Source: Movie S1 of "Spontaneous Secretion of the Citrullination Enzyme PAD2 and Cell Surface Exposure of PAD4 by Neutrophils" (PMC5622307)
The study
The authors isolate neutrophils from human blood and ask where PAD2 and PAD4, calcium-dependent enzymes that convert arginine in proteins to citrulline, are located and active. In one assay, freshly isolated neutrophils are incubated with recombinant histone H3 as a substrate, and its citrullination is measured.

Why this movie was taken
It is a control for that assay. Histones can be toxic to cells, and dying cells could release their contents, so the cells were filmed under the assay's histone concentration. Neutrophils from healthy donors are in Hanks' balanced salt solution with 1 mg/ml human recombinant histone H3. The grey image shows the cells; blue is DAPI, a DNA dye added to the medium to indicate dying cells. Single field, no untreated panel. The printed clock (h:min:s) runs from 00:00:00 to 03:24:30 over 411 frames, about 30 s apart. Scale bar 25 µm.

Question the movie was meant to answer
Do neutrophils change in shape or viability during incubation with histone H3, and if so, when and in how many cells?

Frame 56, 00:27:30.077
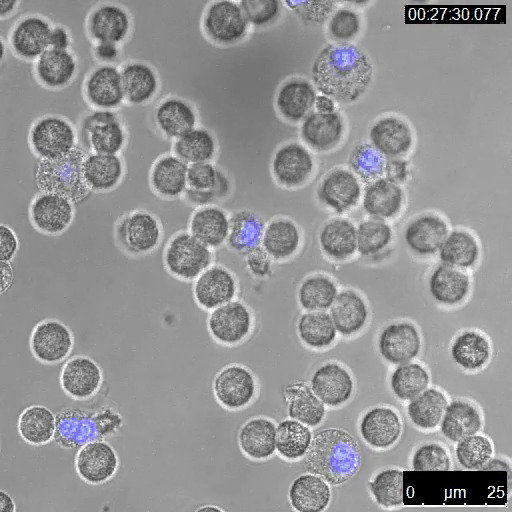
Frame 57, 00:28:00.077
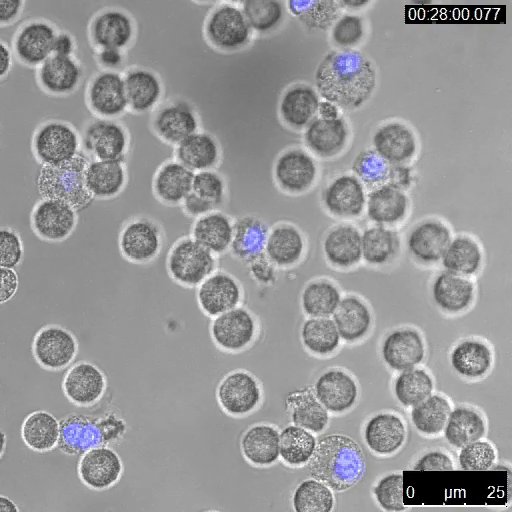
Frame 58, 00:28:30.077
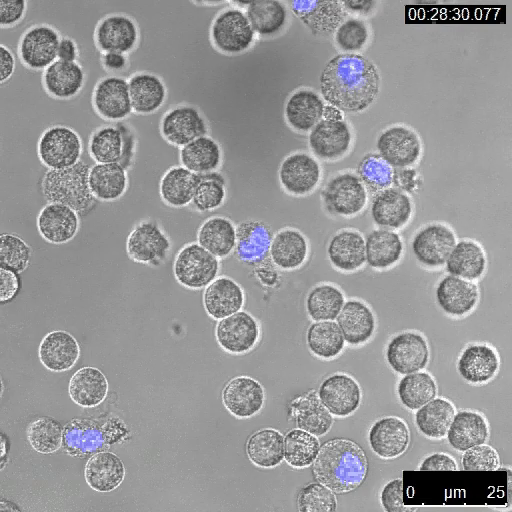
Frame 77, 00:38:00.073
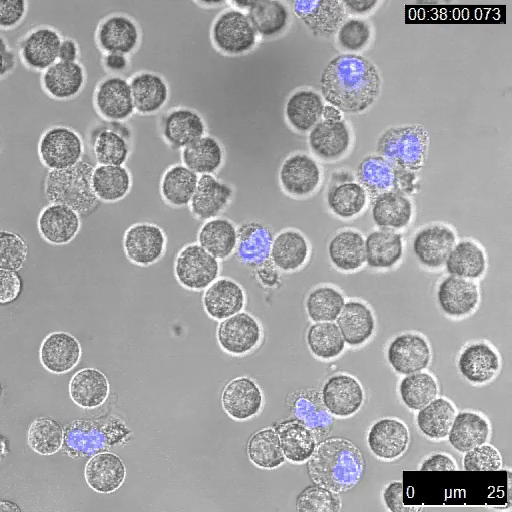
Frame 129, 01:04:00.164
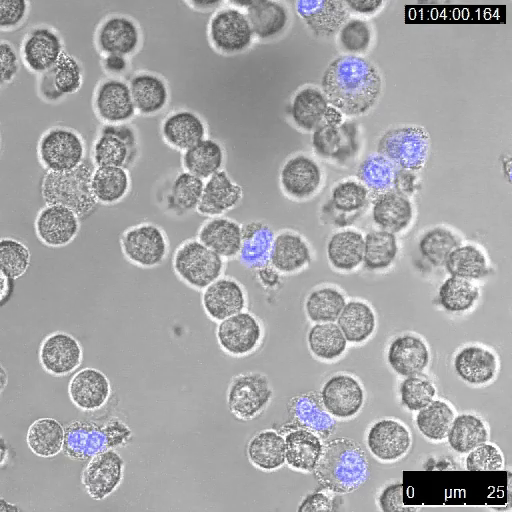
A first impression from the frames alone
Cytoplasm separates into a small granular core and a clear lobe that changes sides. Seen: cells repeatedly show a compact, round granular body with a sharp edge beside a clear lobe. The lobe relocates within 30 to 60 s, and in some cells (the upper pair near frame 258) the core is about half the original cell width. The cells remain DAPI-negative during this. Established: circus movement and persistent blebbing occur when membrane detaches from the cortex and the old cortex retains organelles. Inference: the core is probably the nucleus plus granules held inside a contracted actomyosin shell. Polycationic histone bound at the surface may weaken membrane-to-cortex linkage (for example ERM/PIP2), which would explain blebbing without adhesion or crawling.

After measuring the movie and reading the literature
Neutrophil lobes swap sides about once a minute
In one film of human neutrophils in histone H3, cells still excluding the death dye gather into a compact core with a lobe that keeps changing sides, and 18 of 43 live-cell regions show a rhythm that looks 63-80 s long, although 30-second imaging cannot fix the true period and no untreated cells were filmed.

What this movie cannot test comes first. It has no buffer-only field, no actin or membrane label, and one frame per 30 s. Whether H3 causes the behaviour, whether membrane detaches from cortex, and the true period are all open.

The first reader saw DAPI-negative neutrophils split into a small granular core and a clear moving lobe. Core and moving lobe are there in nine cells examined. In six fitted cells the core is about 5-6 µm across, in cells that began near 9 µm, and covers a quarter to a third of the area. The lobe is not clear: it is granule-poor, ragged and patchy. Most strong activity starts near one hour, later than frame 24.

A rhythm is added here. Of 43 live-cell regions, 18 have a spectral excess at 0.7-1.0 cycles per minute beyond all shuffles; 0 of 7 dead regions do. In cells 17 and 19, chosen by eye, the lobe sits on opposite sides in even and odd frames for several minutes; a round live cell and a dead cell show no such difference. Frequencies differ between cells, which argues against focus or acquisition artefacts. But 25 of 43 live regions fail the test, correlation favours 60 s over 30 s in only 20 of 40 active regions, and direction reverses beyond chance in only 2 of 6 fitted cells. The claim is therefore limited to a subset, and 63-80 s may be an alias of a faster rhythm.

The closest kind of behaviour is cortical oscillation of rounded cells, referred to in PMC4807848. I infer that a contracting cortex gathers the core and expels the lobe; actin-driven pseudopods remain a serious rival. Circling is significant in 5 of 22 windows, which were picked after a first look, so circus movement is at most part of it. DAPI first appears at the core's position in cell 41; two other cells checked had no core to test.

Rhythmic cells more often took up DAPI later (12 of 13 against 6 of 28), but an earlier window shows nothing, the cut-off was post hoc and general activity explains much of it. I do not claim prediction of death.

The paper uses the movie for viability and intact morphology over at least 45 min; Figure 5 and the supplementary file add no cell images. Histone-induced ruffling and blebbing is known in endothelium (PMC12338662). What is left as new is the rhythm in neutrophils, from one field. The decisive test is 2-5 s imaging of F-actin and membrane, with and without H3, plus myosin and Arp2/3 inhibitors.

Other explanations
Actin-driven pseudopods or ruffles in primed, poorly attached neutrophils (0.35). For: ragged, textured lobes; histone-treated endothelium ruffles (PMC12338662). Against: core compaction and near two-sided alternation. Needs F-actin imaging; cannot be run.
Slow change of cells kept 3 h in HBSS, or light/DAPI exposure, without any H3 effect (about 0.5 as the trigger, compatible with either mechanism). For: most onset after about 1 h; no control. Nothing in the movie speaks against it.
Irregular lobes without rhythm: sufficient for the 25 of 43 live regions that fail the test; disfavoured for the 18 that pass.
Focus, jitter or alternate-frame artefact: disfavoured; 0 of 7 dead regions pass and peak frequencies differ between cells.
Early death stage: exploratory only. For: 12 of 13 rhythmic regions alive at frame 258 later became DAPI-positive, against 6 of 28 others (frames 170-258, Fisher p 2e-5); 14 of 19 against 4 of 22 for frames 210-258. Against: 3 of 6 versus 19 of 39 for frames 70-118 (p 1.0); cut-off post hoc; rhythm follows activity (rho 0.83) and activity alone also separates the groups (p 0.006); several DAPI times were adjusted by hand and not all checked by eye for stain from a neighbour.

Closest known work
Nearest opened: PMC12338662 (passages): histones on endothelial cells cause ruffling, blebbing, rounding and dye entry within an hour. Same: histone exposure, membrane motion before dye entry. Differs: adherent endothelium; no core-lobe alternation or rhythm in the passages read.
PMC4807848 (passages): describes earlier work on periodically protruding rounded cells and cites Kapustina 2013 (PMC3542801, not available), Salbreux 2007 (title only) and Paluch 2005 (PMC1366569, not available). Same kind of behaviour; periods could not be compared.
PMC2705188 (passages): nocodazole makes non-adhering cells contract for hours through RhoA and myosin. Differs: drug and cell types.
PMC4632591 (passages): model of cyclic bleb growth and retraction. PMC7817837 (passages): calcium and ezrin in bleb cycles. PMC5423591 (passages): 4.1% NETosis in unstimulated neutrophils at 3 h; no lobes described in the passages read.
Not opened: PMC10778383, PMC5614560.
Left as new: the rhythm in a subset of human neutrophils, in one field with H3 present. Ten searches of titles and abstracts found no neutrophil record of it; that is not proof of absence.

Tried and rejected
Full-range ring fit (9-19 px) jumped between core and whole cell and was narrowed. Steady rotation as the sole motion: signs of successive direction changes did not repeat above chance in any of six cells, and 17 of 22 rotary windows were not significant. Travelling-wave index (0.28-0.72) had no null and was dropped. Threshold onset and lead to death were dropped because the threshold sat at baseline. Higher correlation at 60 s than 30 s as a general rule failed: 20 of 40. Core offset as a detector failed in touching round cells. Rhythm as a predictor of death: no link at frames 70-118, so removed from the main claim.

